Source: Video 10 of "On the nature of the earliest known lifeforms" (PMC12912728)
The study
The authors turned a Gram-positive bacterium, Exiguobacterium strain-Molly, into wall-less protoplasts (called EM-P). They grow these in half-strength tryptic soy broth with 7% (w/v) Dead Sea Salt at 30 °C, conditions meant to resemble salty coastal waters of the early Earth. They follow the cells' shapes and life cycle and compare them with published images of Archaean microfossils.

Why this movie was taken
It belongs to the basic description of how EM-P cells look and reproduce, and the text cites it where reproduction is discussed. It is a single-panel greyscale movie that looks like phase contrast, with no fluorescent marker evident; dense material in focus looks dark with a bright halo, and objects out of focus look faint or ringed. The printed caption is nearly the same as that of another movie (Video 17) and may not describe this file exactly. Frame interval, total duration and culture age are not given, and no clock is printed. About 47 of the 201 frames are distinct, so many are repeats. Scale bar 5 µm, per the caption.

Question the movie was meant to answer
What do EM-P cells and any smaller bodies near or touching them look like, and do their position, size or attachment change over time?

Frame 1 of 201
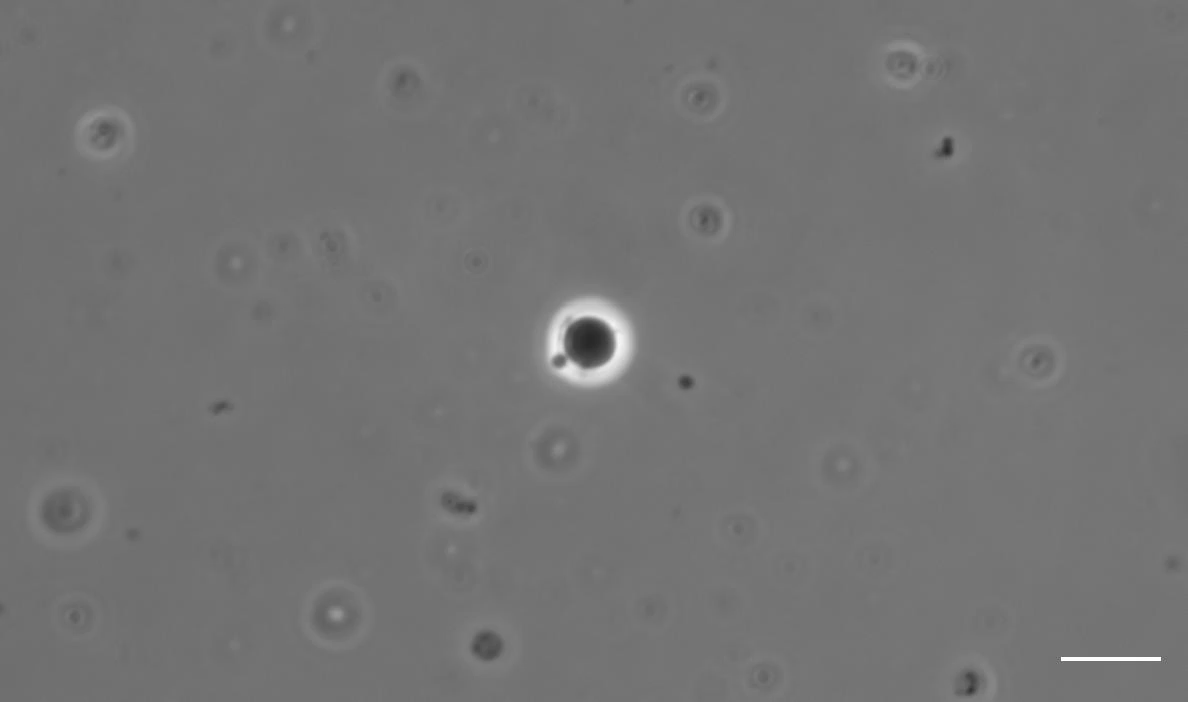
EM-P is a bacterium living without its wall, so only the plasma membrane bounds the cytoplasm. A bare membrane cannot resist much turgor, so wall-less cells depend on an osmotically supportive medium (PMC5390494), and shape follows membrane tension and how much membrane the cell makes relative to its volume. Other wall-less bacteria (L-forms) proliferate without the FtsZ division machinery; in Listeria L-forms, daughters can stay joined to the mother by thin membrane strands that carry small vesicles (PMC5123018). EM-P itself is reported to make daughters internally or as external strings (PMC12349896). The movie asks whether small bodies near such cells are attached, and whether they move, grow or detach.

At this moment one cell, about 2.5 µm across, is nearly a sphere, as expected of a taut membrane with little surface to spare. Its uniformly dark interior and strong halo indicate dense, retained cytoplasm, so it is probably intact. A body of roughly 0.7 µm sits against its surface, a faint, thin structure borders the margin on the same side, and a fainter mark sits elsewhere on the rim. The small body could be a bud, a released daughter still tethered, or a particle that has merely settled there; one frame cannot decide. A similar-sized free body lies about 5 µm from the cell's centre. Paler spheres and small clumps around them are mostly out of focus, so their condition cannot be judged.

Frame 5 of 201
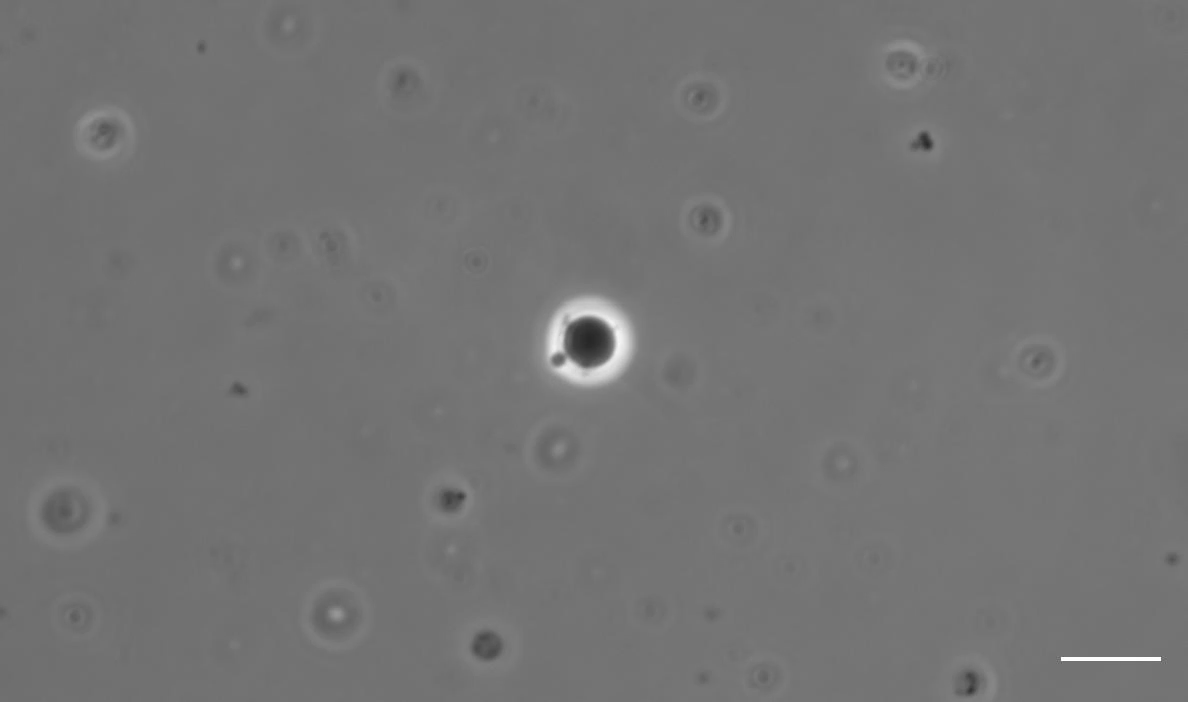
The small body on the large cell's surface behaves as if it is held there, while similar-sized bodies in the medium move past. It keeps its place against the membrane to within about 0.1 µm, yet free bodies shift by up to 1.3 µm. Most of them, including the two larger clumps and the body nearest the cell, shift the same general way, and one elongated clump goes another. That mixture fits Brownian motion on top of a weak current, although a single step cannot prove a current and weak swimming cannot be excluded. The clumps also turn: one now shows three lobes, probably a few small bodies stuck together. The nearby free body has blurred within about 0.7 µm of its place, most likely by drifting out of the focal plane rather than lysing.

This weakens the idea of a particle resting loosely on the cell, but membrane continuity, a thin tether and simple adhesion would all look alike. The large cell stays round and dense, with no visible growth or pinching. Most paler spheres also hold position, so they are probably settled on or stuck to the glass.

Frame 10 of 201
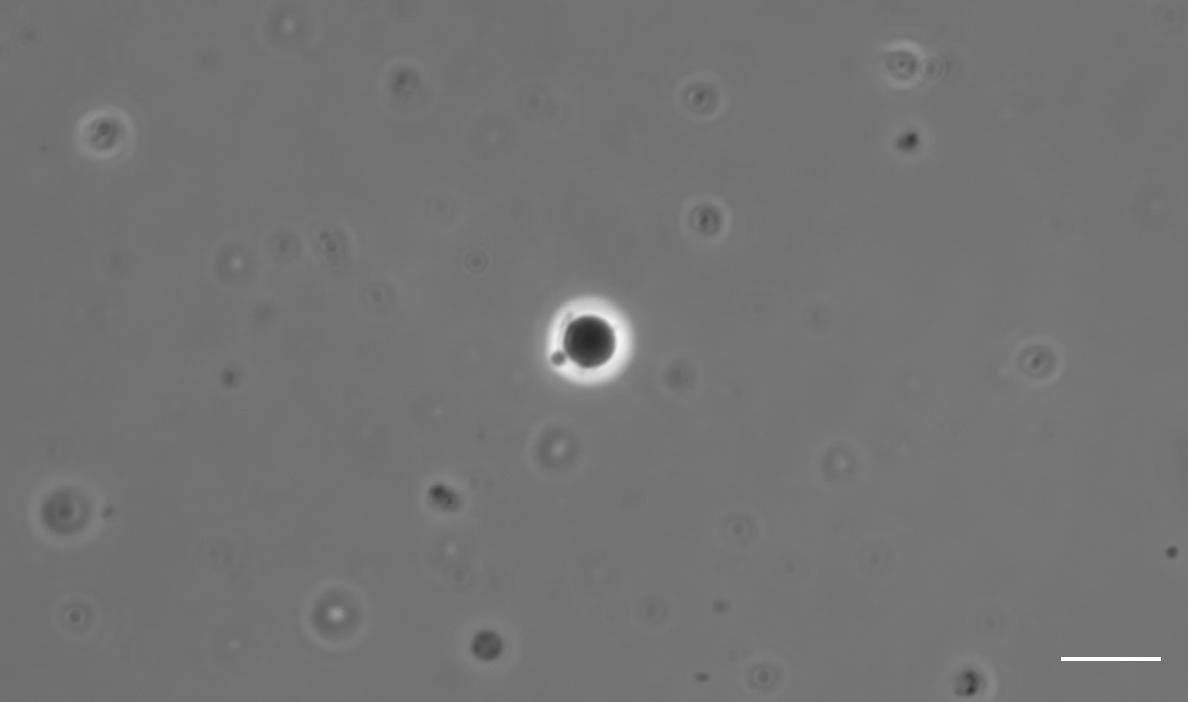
The small body stays held against the large cell while unattached bodies keep moving, so the case for attachment strengthens, though not for any particular kind. It moves less than about 0.1 µm relative to the membrane, whereas the three-lobed clump shifts about 0.7 µm and looks more compact, most likely because it has turned and left focus rather than because its parts have fused. A second, lower clump also shifts about 0.8 µm, the same way as the first. It overlaps a paler round body that keeps its place, so their combined outline changes without either needing to change shape.

A small body beside a large pale sphere makes a useful comparison: it comes into sharper focus and moves about 0.4 µm closer, so mere nearness does not imply a fixed connection, although a slack tether is possible.

The dense cell shows no measurable growth, constriction or loss of contents. Its attached body neither enlarges nor separates, so there is still no direct evidence of budding.

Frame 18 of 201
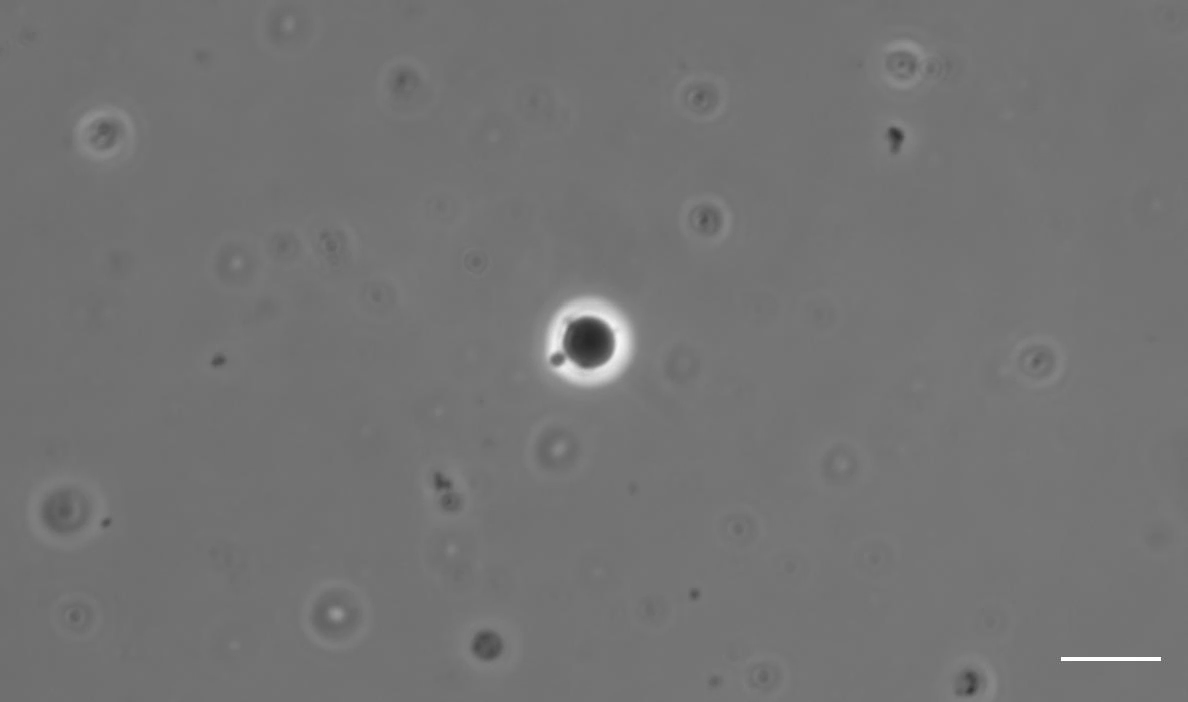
A free clump parts from a settled neighbour it had been overlapping, while the large cell's small companion stays fixed to its membrane. The lower clump's dark lobes pass through a hooked outline and come to lie beside a round, paler body that has not moved, with the two now about 1 µm apart. They are therefore better read as a mobile clump passing a settled body, or resting briefly against it, than as one assembly dividing. The upper clump, which had looked compact, moves about 0.7 µm and shows separate lobes again, which supports the earlier view that its parts had only turned out of focus rather than fused.

The body beside the large pale sphere shifts about 0.5 µm, yet remains roughly 2 µm from that sphere's centre. This fits a slack tether, though so short a track could also be chance motion nearby.

The large cell's companion again holds its place within about 0.1 µm while several free bodies travel about 1 µm. It neither grows nor pinches away, so stable attachment is better supported than active budding.

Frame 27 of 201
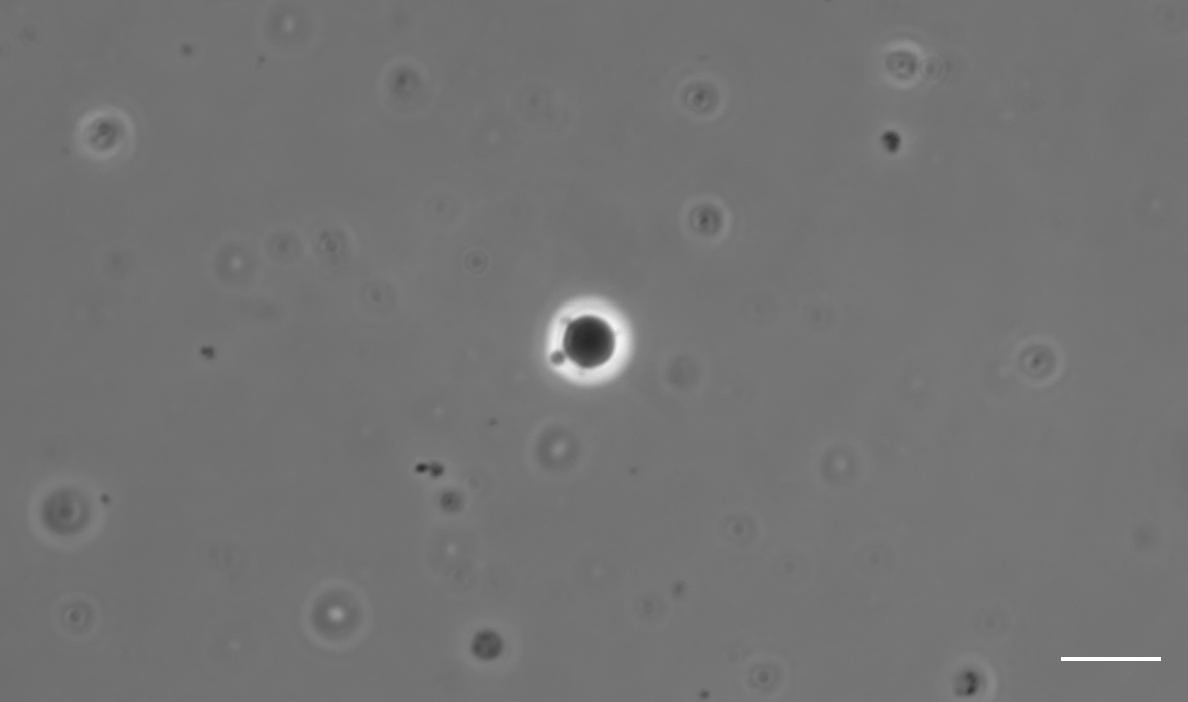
The wandering clump and the settled body next to it are clearly independent. The clump drifts about 1 µm away and shows two clear lobes, while the rounder body stays where it was, widening the distance between them from about 1 to 2 µm. Nothing stretches between them as they part.

The body beside the large pale sphere moves about 1.2 µm, mostly around the sphere, and stays about 2 µm from its centre. A swing at constant radius is what a tether would allow, but the lower clump moves in a broadly similar direction, no connecting strand is visible, and a free body carried past the sphere would do the same.

The dense cell's companion holds its place while free bodies move 0.3–1.2 µm. The fainter structure elsewhere on its margin also persists. Neither shows growth or pinching, so both look like stable surface attachments over this interval, of unknown origin.

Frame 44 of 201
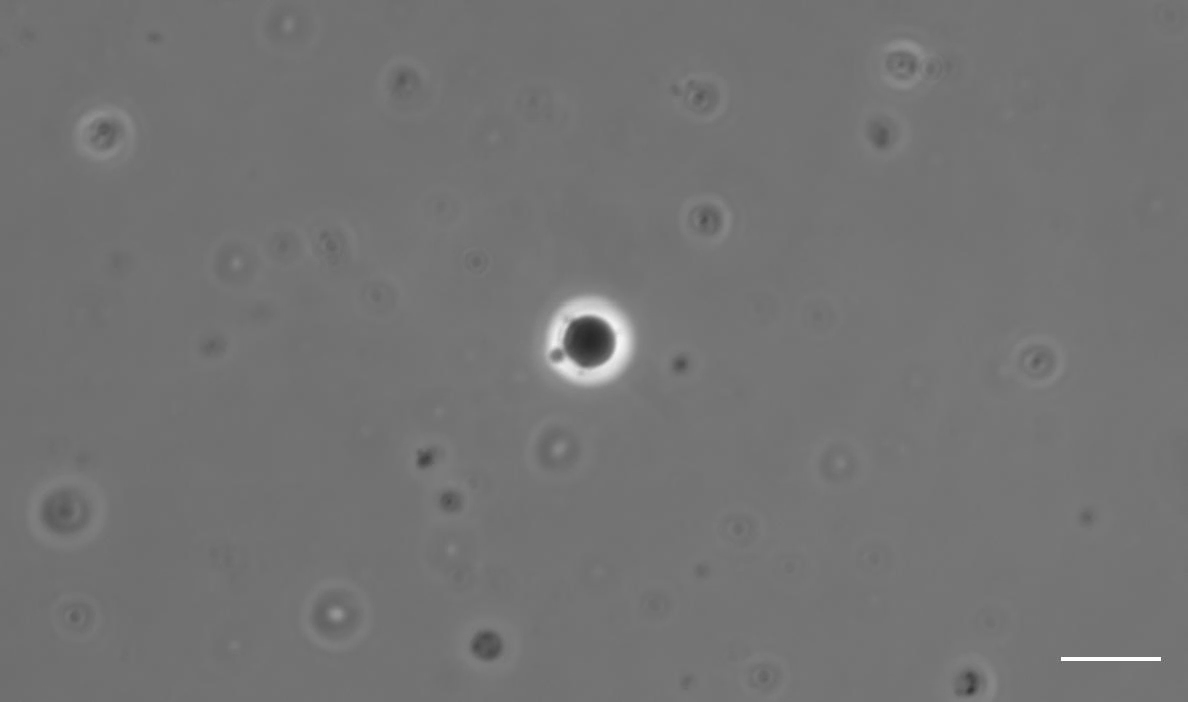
The small companion is held at a fixed distance from the large cell but rocks over roughly 0.3 µm along its margin. It stays about 1.7 µm from the cell's centre and briefly pales, probably by tipping slightly out of focus. A flexible neck, a short tether or adhesion to fluid membrane would all allow this, but the marginal structure turns the same way by a similar angle, so at least part of it is probably the whole cell rocking. The cell and companion do not visibly grow or constrict.

The body beside the large pale sphere has moved out from about 2 to 2.8 µm while blurring. That weakens the idea of a tether of fixed length. Another free body travels 3 µm in broadly the same direction and the clumps shift a little, so a slow current with Brownian motion on top now explains the free bodies better than diffusion alone.

The blurred free body near the large cell sharpens again into a small, dark body, supporting focal drift over lysis. The upper three-lobed clump meanwhile turns and defocuses. Two tiny specks become visible at the margin of a smaller pale sphere; with no bud seen beforehand, they may simply have come into focus.

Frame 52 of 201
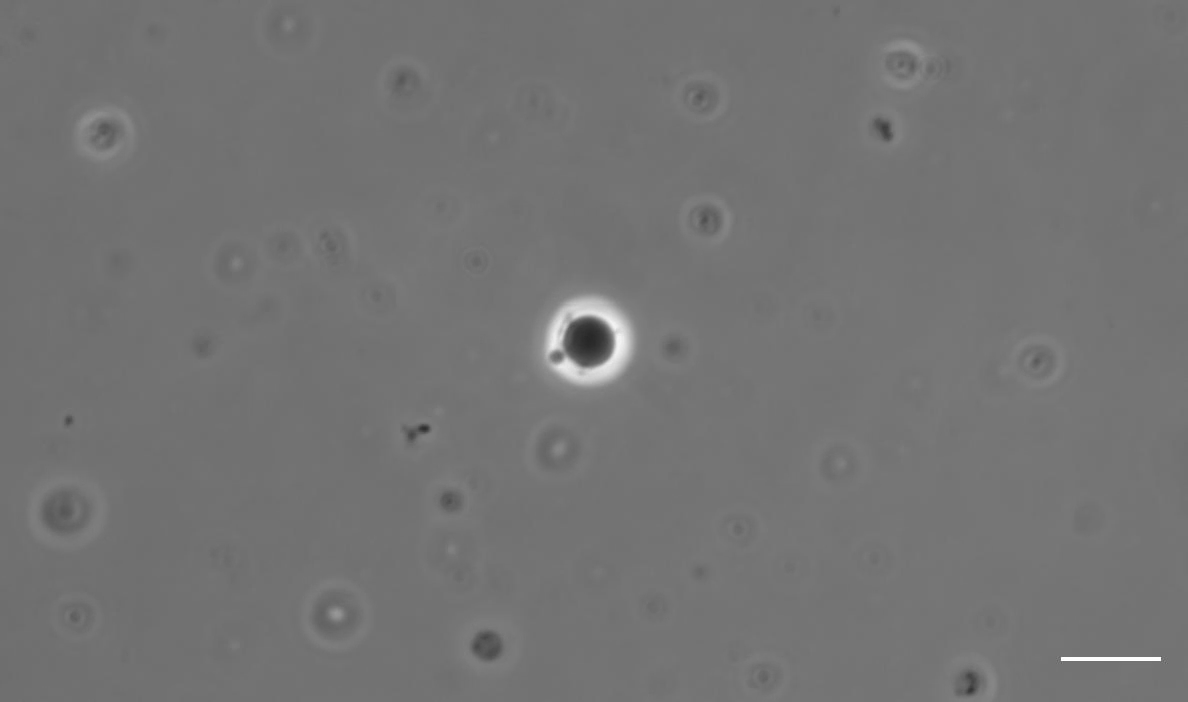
The small body near the large pale sphere now behaves as a free particle rather than a tethered daughter. It sharpens while moving steadily outward, from about 2.8 to 4.6 µm from the sphere's centre, with no visible strand behind it. The lower clump and the free body near the large cell shift about 1 µm or more in nearly the same direction, so a slow current probably carries all three. The slack tether I had kept open now looks unlikely.

The dense cell's companion, by contrast, pales and darkens again while staying about 1.7 µm from the cell's centre. That repeats the small tipping seen before, and shows neither growth nor release. The cell keeps its round, dense form.

The lower clump drifts about 1.4 µm and turns into focus as a branched, angular group of at least three small bodies. The upper clump also regains its lobes almost in place. Both therefore still look like joined bodies turning, with no sign of budding.

A small body beside another pale sphere is seen away from its margin and fades, but loss of focus and departure cannot be told apart.

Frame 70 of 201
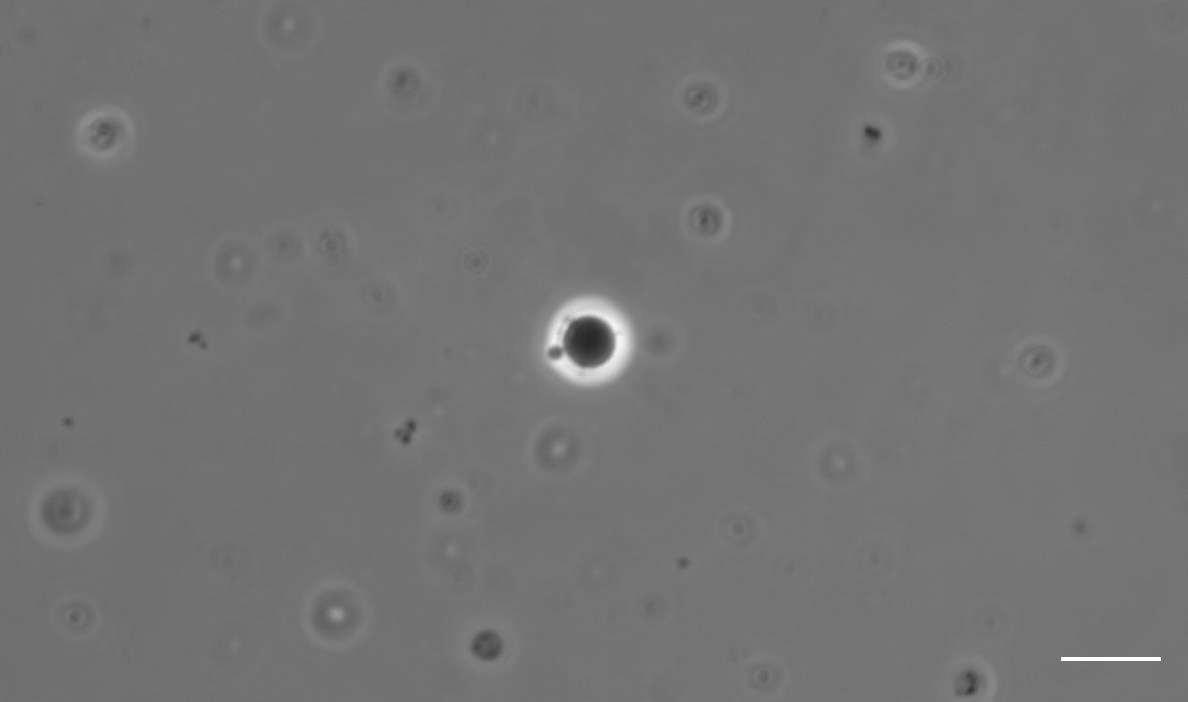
The large cell's companion remains held to its surface, while a free body nearby keeps moving in the medium. The companion shifts about 0.2 µm along the margin, still 1.75 µm from the cell's centre, and neither it nor the dense, round cell visibly grows or pinches. The free body, about 4 µm away, sharpens into a compact dark sphere, then blurs again as it moves to about 3.5 µm. A contents-losing body would not regain its density, so this is vertical movement and not lysis.

One blurred object far to the left of the cell resolves into about three small bodies in contact. It is the elongated clump seen early on and has drifted back into focus rather than just fragmented, so some other faint bodies may also be clumps. The branched clump turns until at least three, perhaps four, rounded units show, still together.

The body that had left the large pale sphere wanders about 0.7 µm sideways and returns, still 4.5 µm from it. Its earlier outward run was shared by other free bodies, so it reflects drift in the medium and not directed release.

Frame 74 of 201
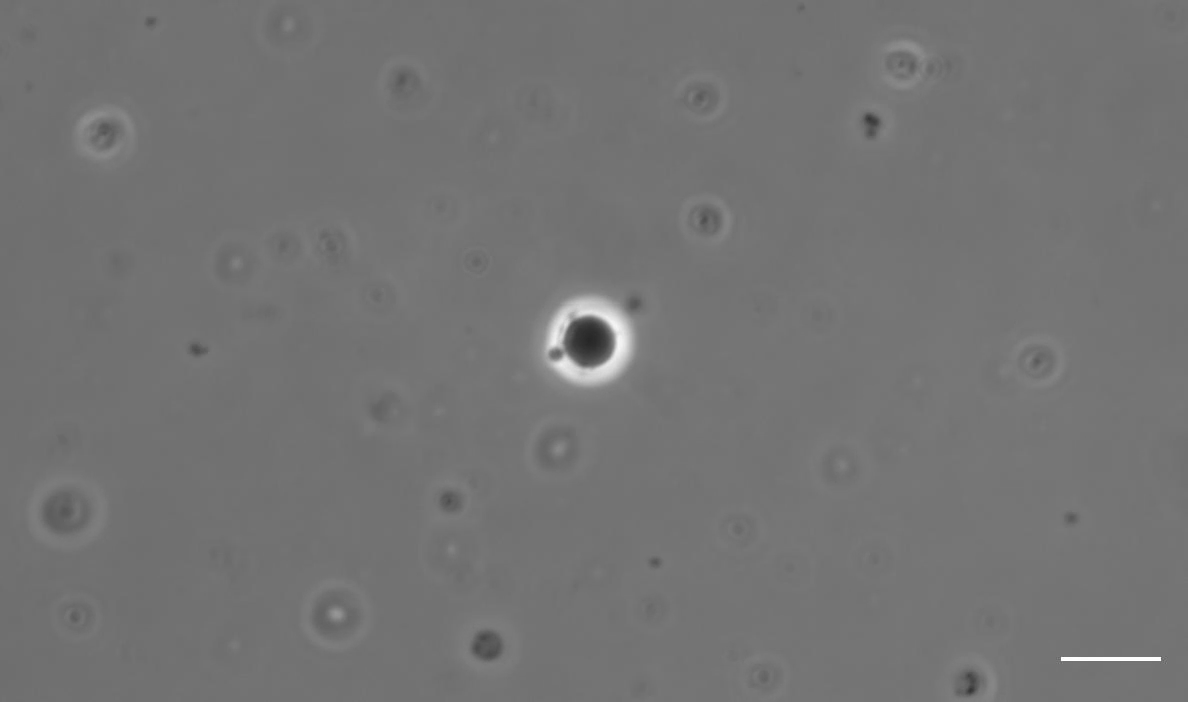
A free body has drifted close to the large cell from the medium, showing how a neighbour that looks newly budded can simply arrive from elsewhere. It moves about 2.3 µm around and inward, from 3.5 to 3.0 µm from the cell's centre, and sharpens just outside the halo. The branched clump shifts in a similar direction over the same interval, so a slow current probably helped carry both. The visitor still does not touch the membrane. Seen in this frame alone, it might pass for a daughter just released, but its earlier positions argue against that.

The attached companion again holds at about 1.75 µm from the centre, and the faint structure on the same side of the margin persists. The cell stays round and dense, with no visible growth or constriction.

The branched clump drifts about 1.6 µm and leaves focus, appearing as a single smudge, so its lost lobes are not evidence of fusion. The upper clump turns to show its lobes again. The body that had left the large pale sphere fades, probably by the same vertical drift.

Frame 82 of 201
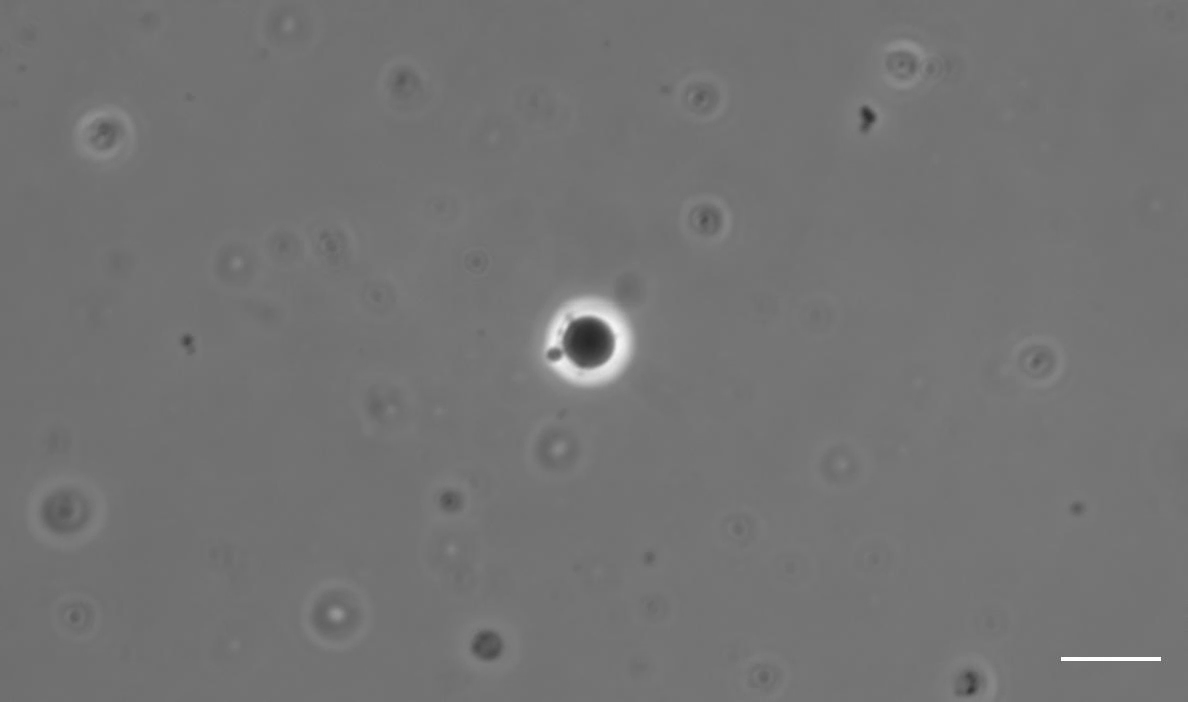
The visitor passes the large cell without ever touching it. It backs off from about 3.0 to 3.2 µm from the cell's centre, moves around the margin and blurs into a broad smudge, as expected if it is leaving the focal plane. Its edge never came within about 1 µm of the membrane, so its departure says nothing about whether the surface is sticky. The companion meanwhile stays at about 1.8 µm, held throughout. The faint marginal structure looks slightly beaded, perhaps a thin strand or a row of tiny bodies, but it does not visibly grow.

A tiny body comes into view beside a smaller pale sphere and shifts from roughly 1 to 1.8 µm from its centre. This could be a released daughter, but no bud or neck was seen first, so a passing particle is as likely.

The upper clump and the far left-hand clump turn and keep their lobes together. The branched clump stays a broad smudge, so its parts cannot be followed here.

